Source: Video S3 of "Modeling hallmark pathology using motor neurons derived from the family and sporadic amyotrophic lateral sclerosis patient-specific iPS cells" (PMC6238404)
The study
The authors make motor neurons from induced pluripotent stem cells of ALS patients (one with a TDP-43 G298S mutation, two sporadic) and examine TDP-43, neurofilaments and mitochondria in them.

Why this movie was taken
It is one channel of a live recording of neurofilaments and mitochondria in cultured motor neurons. The ALS cells carry a doxycycline-inducible neurofilament-light-EGFP fusion at the AAVS1 locus; the patient line is not stated. Mitochondria were labelled with MitoTracker Orange. This file is the red channel only (filter label mChr), so red reports mitochondria; transmitted light, green and merged views are separate files. Single panel, 40x objective, 10 µm scale bar. The printed clock runs from 1 s to 18 min 39 s over 101 rounds (about 11 s per round); the file has 51 frames, so probably every second round. The methods instead state every 5 s for 10 min.

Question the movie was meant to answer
How are mitochondria distributed in the neurites of these motor neurons, and do they move during the recording, where and in which direction?

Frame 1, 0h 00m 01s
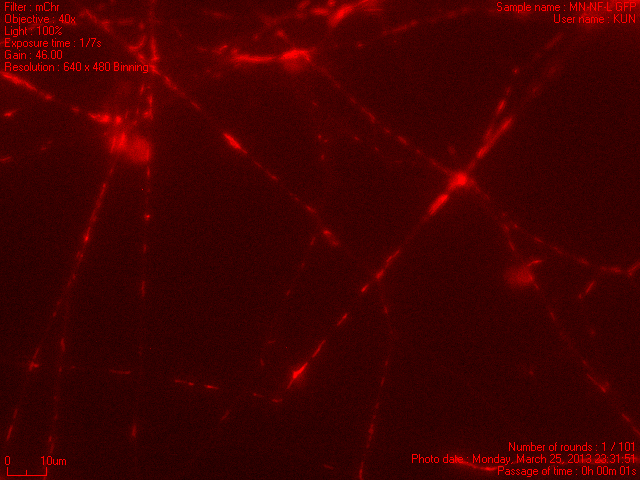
These neurites belong to motor neurons made from an ALS patient's iPS cells, and MitoTracker Orange shows only their mitochondria, so the thin processes appear as trails of organelles. The dye loads according to membrane potential, so the labelled mitochondria were probably polarised when stained. In neurons generally, mitochondria supply ATP and buffer calcium far from the cell body. Kinesin-1 carries them outward along microtubules, dynein carries them back, and anchors such as syntaphilin hold many in place. Neurofilaments share these narrow processes, and their accumulation could obstruct traffic, which is presumably why the two were recorded together.

At the start, mitochondria are spaced along the neurites as single rods a few micrometres long, with unlabelled gaps between them, as in healthy axons elsewhere. They are denser in places: an elongated cluster sits on one long neurite, and a fainter group sits at its branch point, where a second neurite crosses. The companion NF-L-EGFP view places both in neurofilament-rich swellings, with the neurofilament signal ending in a bulb at the branch point and only a thin strand continuing beyond. The bright concentration where several neurites cross, and the blurred bodies about 5–7 µm across, are rounded, refractile bodies in transmitted light: small somata, blebs or dying cells, not simple overlap. One frame cannot separate anchored from moving mitochondria. Because no neurite can be traced with confidence to its own soma, any later movement may have a direction without being clearly anterograde or retrograde.

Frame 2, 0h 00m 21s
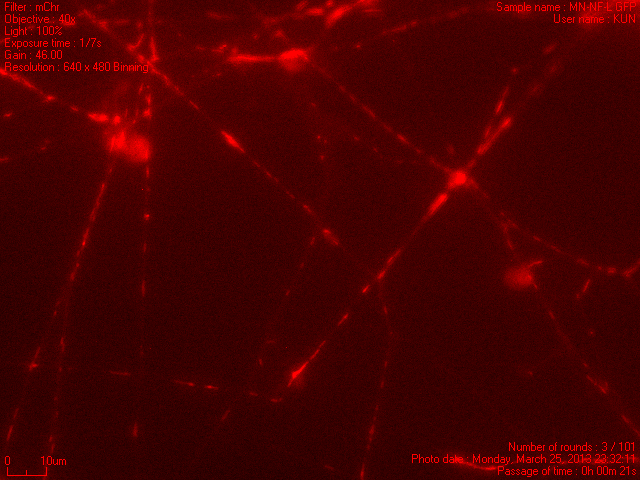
Most mitochondria stay where they were over these 20 s, as expected if they are anchored or pausing: the elongated cluster, the round body at the neurite crossing and most single rods keep their spacing. In neurons generally, a large share of axonal mitochondria are stationary at any time, so this is not in itself evidence of blocked traffic.

Two mitochondria on the neurite descending from the clustered round bodies do move. A bright one lies about 1.5 µm farther from the bodies, and a dimmer one ahead of it about 2.4 µm farther, while rods on either side of them and organelles on the adjacent neurite hardly shift. Stretching of the neurite would have moved those neighbours too, so short motor-driven slides are the likelier reading. They average about 0.07 and 0.12 µm/s, slower than the roughly 0.3–1 µm/s of typical motor runs, so pauses or a tether may be included. The round bodies look brighter, but the cell-free background and the rods brighten too, so illumination or free dye contributes and greater membrane potential is not shown.

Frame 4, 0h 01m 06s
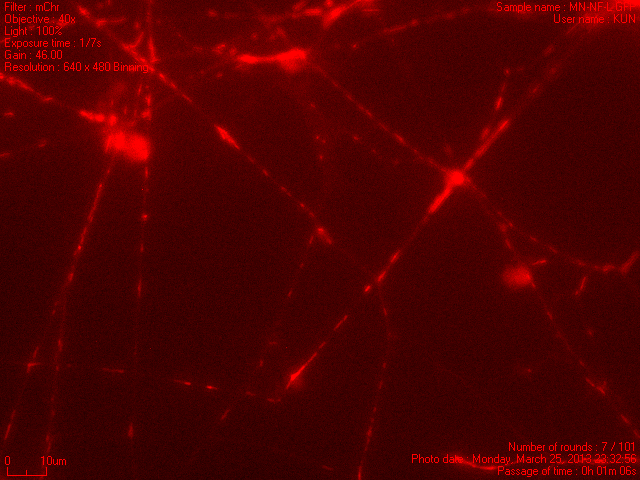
Mitochondrial traffic remains sparse over these 45 s: no labelled organelle makes a clear long run, and most keep their place relative to their neighbours. The elongated cluster, the rods beyond it and the group at the branch point shift together by about 1–1.5 µm away from the branch point while keeping their spacing. The whole field drifts only about 0.3 µm, so it is mainly the neurite that slides and carries its organelles. A second elongated group, in a neurofilament-rich swelling beside the round bodies, also draws away from them by about 1 µm. Cargo moving at 0.5 µm/s would cover some 11 µm between successive recorded frames, so a fast, dim mitochondrion could still be missed.

The earlier pair, on the neurite descending from the round bodies, moves farther from them: the bright one creeps about 1 µm, and the dimmer one gains about another micrometre, then can no longer be told apart near a stationary rod. Rods on either side hold still, so short transport fits better than local stretching.

Below the neurite crossing, the gap between the round body and an elongated mitochondrial group fills in. Arriving or extending mitochondria could do this, but the body and background also brighten, so spreading glow is equally plausible.

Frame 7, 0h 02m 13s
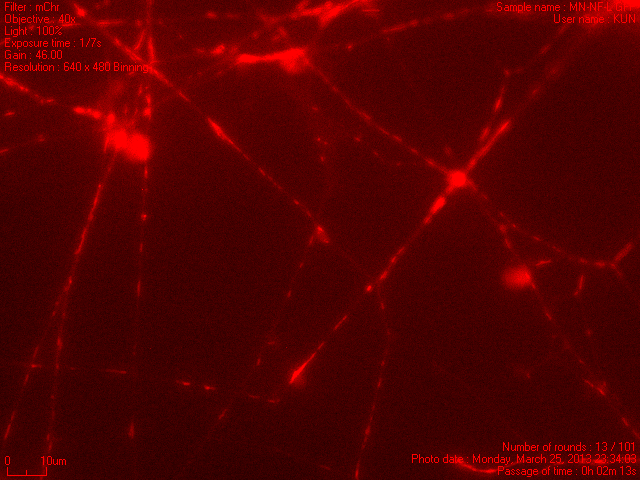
Still no mitochondrion makes a clear motor-driven run; the main movement over these 67 s is of neurites and their cargo together. The elongated cluster moves steadily about 2 µm farther along its long neurite, away from the branch point. Organelles between follow by about 1 µm, and those at the branch point stay put. Mitochondria on the adjacent descending neurite also hold position, so this is local. The graded shift suggests that the neurite is being pulled from the cluster's side and stretched, probably by tension, and carries docked mitochondria with it. Independent transport of the cluster is less likely.

Other neurites move too. The fork beyond the crossing shifts about 2.4 µm toward it, and the group beside the round bodies draws away by a further 1.8 µm. The earlier slow candidates show no sustained run: organelles on their neurite shift by no more than about 0.5 µm.

Below the neurite crossing, the filled gap reopens as the elongated group becomes more compact, leaving a short rod at its far end. The round bodies stay bright, so a return to the original focus does not explain this; a mitochondrion separating from the group is plausible, but net arrival of mitochondria is not supported.

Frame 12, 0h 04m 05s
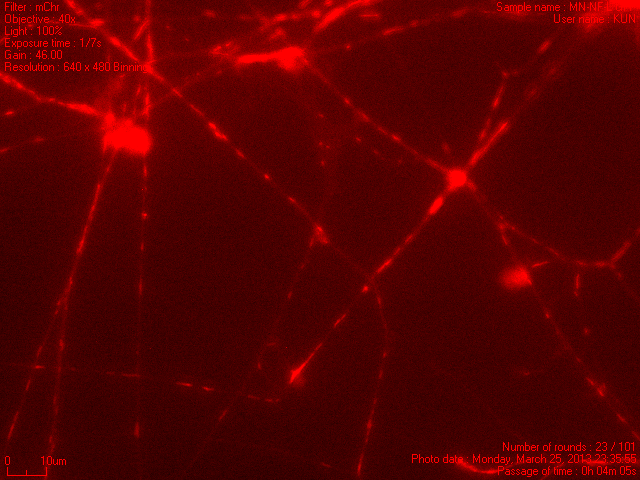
A single mitochondrion below the neurite crossing now makes the first clear motor-like run. The short rod left beside the elongated group moves about 5–6 µm away from the crossing within 22 s (roughly 0.25 µm/s), then parks beside other rods. Its neighbours hardly move, so the neurite is not carrying it.

On the long neurite, net movement is slight. The cluster creeps only about 1.4 µm farther from the branch point and turns from a smooth spindle into a kinked, knobbly group, probably as its mitochondria rearrange or the neurite buckles. The group at the branch point holds its place, so the neurite between them stretches a little more. One rod beyond the cluster appears to jump about 3 µm toward the branch point within 22 s, but it ends where two other rods already lay, so either it ran and joined them or it dimmed; the joined rods then move back with the neurite.

The clustered round bodies themselves shift by about 1.5 µm, and the elongated group beside them moves a similar distance away along its own neurite. Below the bodies, the far ends of the descending neurites swing sideways by about 1–1.5 µm with their mitochondria, which is neurite movement, not transport. Most organelles elsewhere hold position.

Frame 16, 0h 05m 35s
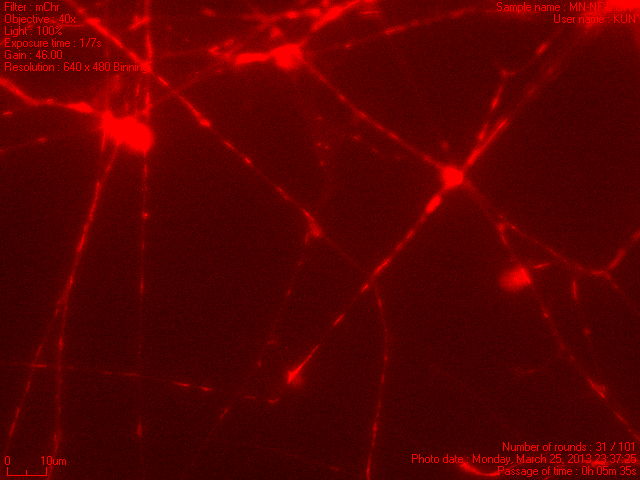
The long neurite now slides as a unit, away from the branch point, and takes its mitochondria with it. The kinked cluster is drawn out and travels about 5 µm in 90 s (roughly 0.05 µm/s), and the rods behind it follow by a similar distance. The swollen end at the branch point holds for the first 22 s, then follows by about 2.3 µm. This order, cluster first and end later, stretches the neurite by about 2.5 µm and fits a pull from the cluster's side better than separate motor runs. Within the swollen end, one bright mitochondrial streak does slip: it leaves toward the cluster and gains about 2.6 µm on the swelling, so some individual sliding is added.

Other neurites also reposition with their cargo. The fork beyond the crossing sinks about 2 µm, the neurite branching off below the crossing swings sideways by a similar amount at its far end, and the crossing shifts about 1 µm with the elongated group beside it. The round bodies shift by a further 1.4 µm. The neurites descending from them keep most of their mitochondria in place along their length. No sustained motor-driven run is visible.

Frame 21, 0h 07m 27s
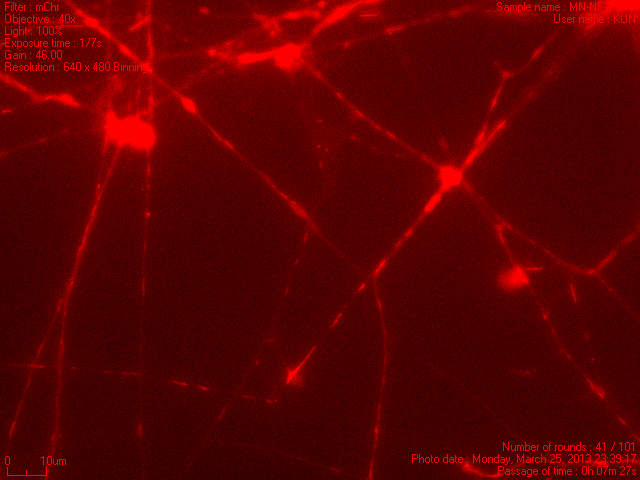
The whole long neurite is now retracting from the branch point, and its mitochondria ride with it. The cluster travels about 4.5 µm in 112 s (roughly 0.04 µm/s), advancing in every recorded frame and becoming a thicker spindle. The swollen end at the branch point moves even farther, about 6 µm, and begins to pass the crossing neurite, which stays in place. The neurite therefore shortens slightly after its earlier stretch, as an elastic process would once its far end lets go. In cultured chick axons, docked mitochondria are likewise carried back in bulk when the axon retracts, though at about 27 µm per hour [PMC5544698], several times slower. Actomyosin contraction or a pull from beyond the cluster could supply the force; neither is reported here. Transport of the swellings one by one is less likely, because they move together.

A second elongated group, on the neurite beside the round bodies, also draws away from them by about 4 µm, mostly in the second half, and thickens. It too lies in a neurofilament-rich swelling.

The fork beyond the crossing shifts about 2 µm toward it, carrying its neurites. The crossing and most mitochondria on the descending neurites hold position, which excludes field drift.

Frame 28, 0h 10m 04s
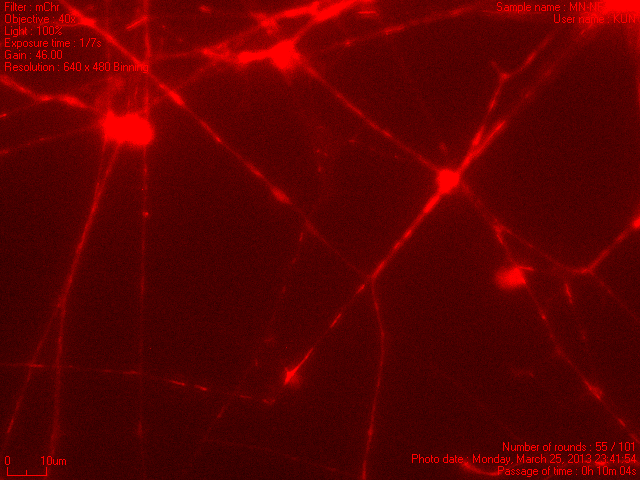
The swollen end of the long neurite now clears the branch point and keeps retracting, with its mitochondria inside. It travels about 6 µm in 157 s (roughly 0.04 µm/s) and gathers into a compact spindle, while the crossing neurite at the branch point stays in place. In the companion views the same spindle is the neurofilament-rich end bulb, and it leaves only a thin strand behind. The cluster ahead slows, gaining about 3 µm, so the distance between the two falls by about 3 µm, close to its value at the start. A process stretched earlier and now recoiling from its released end would behave this way, so neurite retraction explains the gradient without separate transport of each swelling. The mitochondrial streak that left the bulb slips about another 2.6 µm toward the cluster relative to it.

The group beside the round bodies stops drawing away and creeps back about 2 µm, so part of that displacement was not sustained. A dye-filled, rounded body comes into view at the field edge on the neurite leading to the fork; in transmitted light it resembles the other round bodies, so it is not a single organelle. Most mitochondria on the descending neurites stay put.

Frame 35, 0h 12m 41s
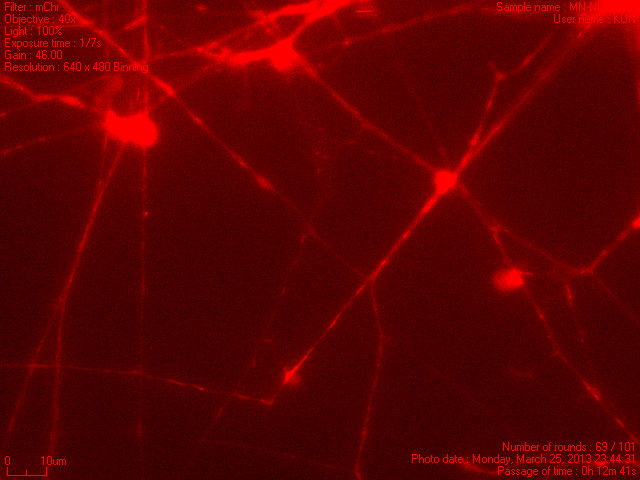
The retraction of the long neurite comes to a halt. The spindle at its end travels another 5 µm, about 4 µm of it in the first 67 s (roughly 0.06 µm/s), then is nearly stationary for the last 45 s. The cluster ahead shifts about 3.5 µm in the same direction and stops at a similar time, while the branch point hardly moves. This shared stop shows that the two are mechanically coupled, and the small remaining shortening between them fits elastic recoil. A new balance between tension and adhesion could end the movement, but force is not measured here.

A bright rod between them vanishes from its place and the streak about 5–6 µm ahead brightens within 22–45 s. If the rod joined it, the rod outran the neurite by about 4.5 µm, at some 0.15–0.25 µm/s, and was probably motor-driven.

Rods elsewhere lose contrast, including along the neurite below the crossing and those on the descending neurites. Transmitted light stays equally sharp, so a focus change is unlikely. Dye bleaching in the rods or leaving them fits better, and the latter could follow a fall in membrane potential. Most mitochondria on the descending neurites still hold position.

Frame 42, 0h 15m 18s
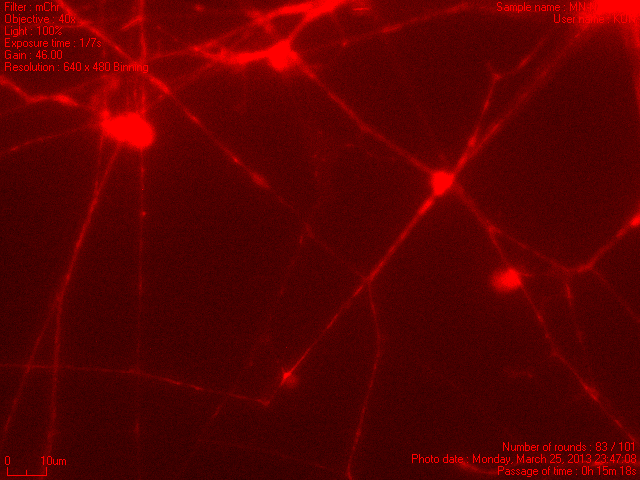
The slow retraction of the long neurite has nearly ended. Over these 157 s its mitochondria move only about another 1 µm in the same direction, away from the branch point, much of it as one small step between about 13 min 48 s and 14 min 11 s. The cluster and the spindle at the neurite's end take that step together, and rods between them follow by about 0.2–1.5 µm. There is no recoil toward the branch point. A joint step like this fits a slip of the whole neurite against its attachments better than transport of individual swellings, which would not need to move at the same moment.

Mitochondria on the neurites descending from the round bodies, at the crossing and around the fork stay in place. The neurite branching off below the crossing swings sideways by about 1 µm at its far end, moving its organelles with it. No sustained motor-driven run is visible. Rods remain poorly separated and slightly fainter. Bleaching or dye leaving the mitochondria could produce this; lost membrane potential is possible but not shown.

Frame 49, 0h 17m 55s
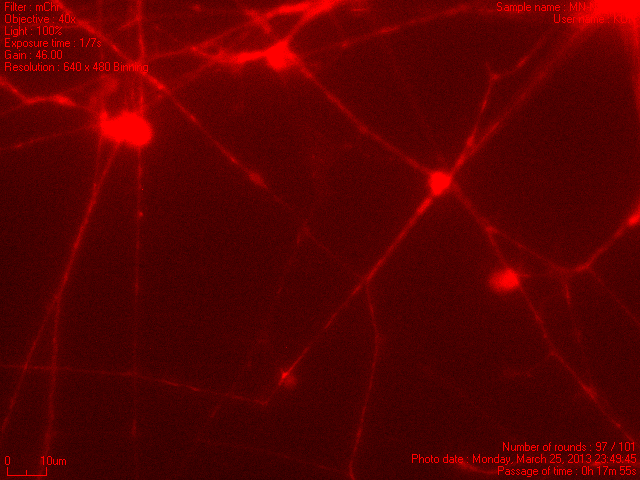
Mitochondrial traffic stays almost still for these 157 s. The rods on the long neurite and the spindle at its end stay within about 0.5 µm once the small shift shared by the whole field is discounted; the cluster creeps somewhat less than 1 µm farther from the branch point. The small bright organelle below the round bodies and most mitochondria at the crossing and fork also hold position. The long neurite's retraction has thus not resumed in roughly six minutes. That fits a neurite and its docked cargo reaching a balance of tension and adhesion, though neither is measured here.

The one local exception is the neurite branching off below the crossing, whose far end swings sideways by about 1 µm, carrying its labelled organelles rather than transporting them along it.

No organelle makes a sustained motor-driven run that can be followed, although rapid or dim ones could escape this sampling, and the rods have faded further. Stationary mitochondria are common in healthy axons, so this alone does not show ALS- or neurofilament-related blockage.

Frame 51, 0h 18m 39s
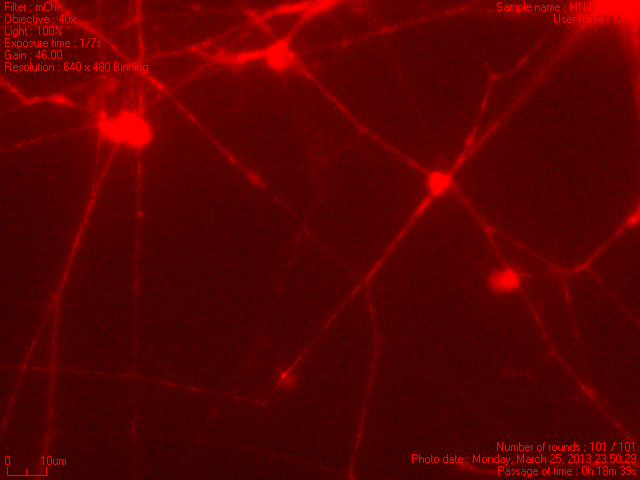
Mitochondrial traffic stays essentially at rest over the last 44 s. The groups and rods on the long neurite, the spindle beside the round bodies and the small organelle on the descending neurite all keep their places to within the slight shift of the whole field. The long neurite has therefore been nearly still for more than six minutes, consistent with docked mitochondria in a mechanically settled process.

Across the recording, mitochondria occupy the neurites as scattered rods and local groups, and most do not move along their neurite. The clearest displacement was retraction of the long neurite by about 20 µm, at up to 0.03–0.06 µm/s, which carried its mitochondria and neurofilament-rich swellings together. Only a few short single-organelle slides or runs stood out, the clearest about 5–6 µm long below the crossing. Without identified somata, none can be called anterograde or retrograde with confidence. If the neurofilament-rich bulb at the branch point was the neurite's end, its retraction was probably toward the soma. Without control neurons, the sparse transport cannot be attributed to ALS or to neurofilament obstruction.

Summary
These patient-derived motor neurons hold mitochondria along thin neurites. In neurons generally, kinesin and dynein move them along microtubules while anchors keep many in place. At 1 s, MitoTracker Orange shows separate rods and several dense groups, and most keep their place along their neurites. The main event is retraction of one long neurite. Its cluster shifts away from the branch point within the first minute or two (about 3 µm by 2 min 13 s). The swollen end at the branch point follows from about 4 min 30 s. By about 12 min both have moved roughly 20 µm, at up to 0.03–0.06 µm/s, and they then nearly stop, without recoil. The distance between them grows by about 5 µm, then returns to its starting value, as in a stretched, elastic process. The companion NF-L-EGFP view shows that both groups lie in neurofilament-rich swellings that travel with them. Forks, other neurites and the round bodies also reposition.

Single organelles move only briefly. One rod below the crossing runs about 5–6 µm away from it before 3 min.

Meanwhile rods give way to smoother signal along many neurites, and the round bodies brighten. Transmitted light stays sharp, so focus is an unlikely cause.

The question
The movie answers this partly. Distribution is clear at 1 s and 2 min 13 s: mitochondria lie as spaced rods a few micrometres long, with local groups on the long neurite and beside the crossing. Movement is partly answered. Most trackable mitochondria stay put relative to their neurite. The large displacements (compare 2 min 13 s, 7 min 27 s and 12 min 41 s) are carriage by a retracting neurite, not organelle transport. A few short slides and runs occur, including two mitochondria moving away from the round bodies in the first minute. Anterograde or retrograde direction is not established, because no neurite is traced to its soma; retraction of a terminal bulb would be toward the soma. Coarse sampling and the late loss of distinct rods could hide movement, and nothing here tests an ALS effect.

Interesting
1. Mitochondrial rods lose contrast while neurites and round bodies gain smooth signal (1 s versus 12 min 41 s). The cell-free background also rises by about a quarter in the first two minutes, so illumination or free dye contributes early on. Later loss of rods could mean depolarisation or light damage releasing dye, or bleaching. The change is certain, the cause is not. Test with lower light, an unilluminated neighbouring field, FCCP, and a matrix-targeted fluorescent protein.

2. The long neurite retracts with its docked mitochondria, and its cluster moves before its end. In cultured chick axons, docked mitochondria are also carried back in bulk during retraction, but at about 27 µm per hour [PMC5544698]; here the peak is several times faster. Myosin II is implicated in neurite retraction and retraction bulbs elsewhere [PMC7563147]. I am sure of the joint movement and unsure of the force or trigger, which could include light damage. Test by inhibiting myosin II, lowering light, and severing the neurite by laser.

3. The fork beyond the crossing shifts roughly 6 µm toward it by 7 min 27 s. Adhering neurites may be unzipping, or pulled by moving cells. Displacement is clear; unzipping is a guess. Test with membrane labelling, adhesion-blocking antibodies and traction-force measurements.

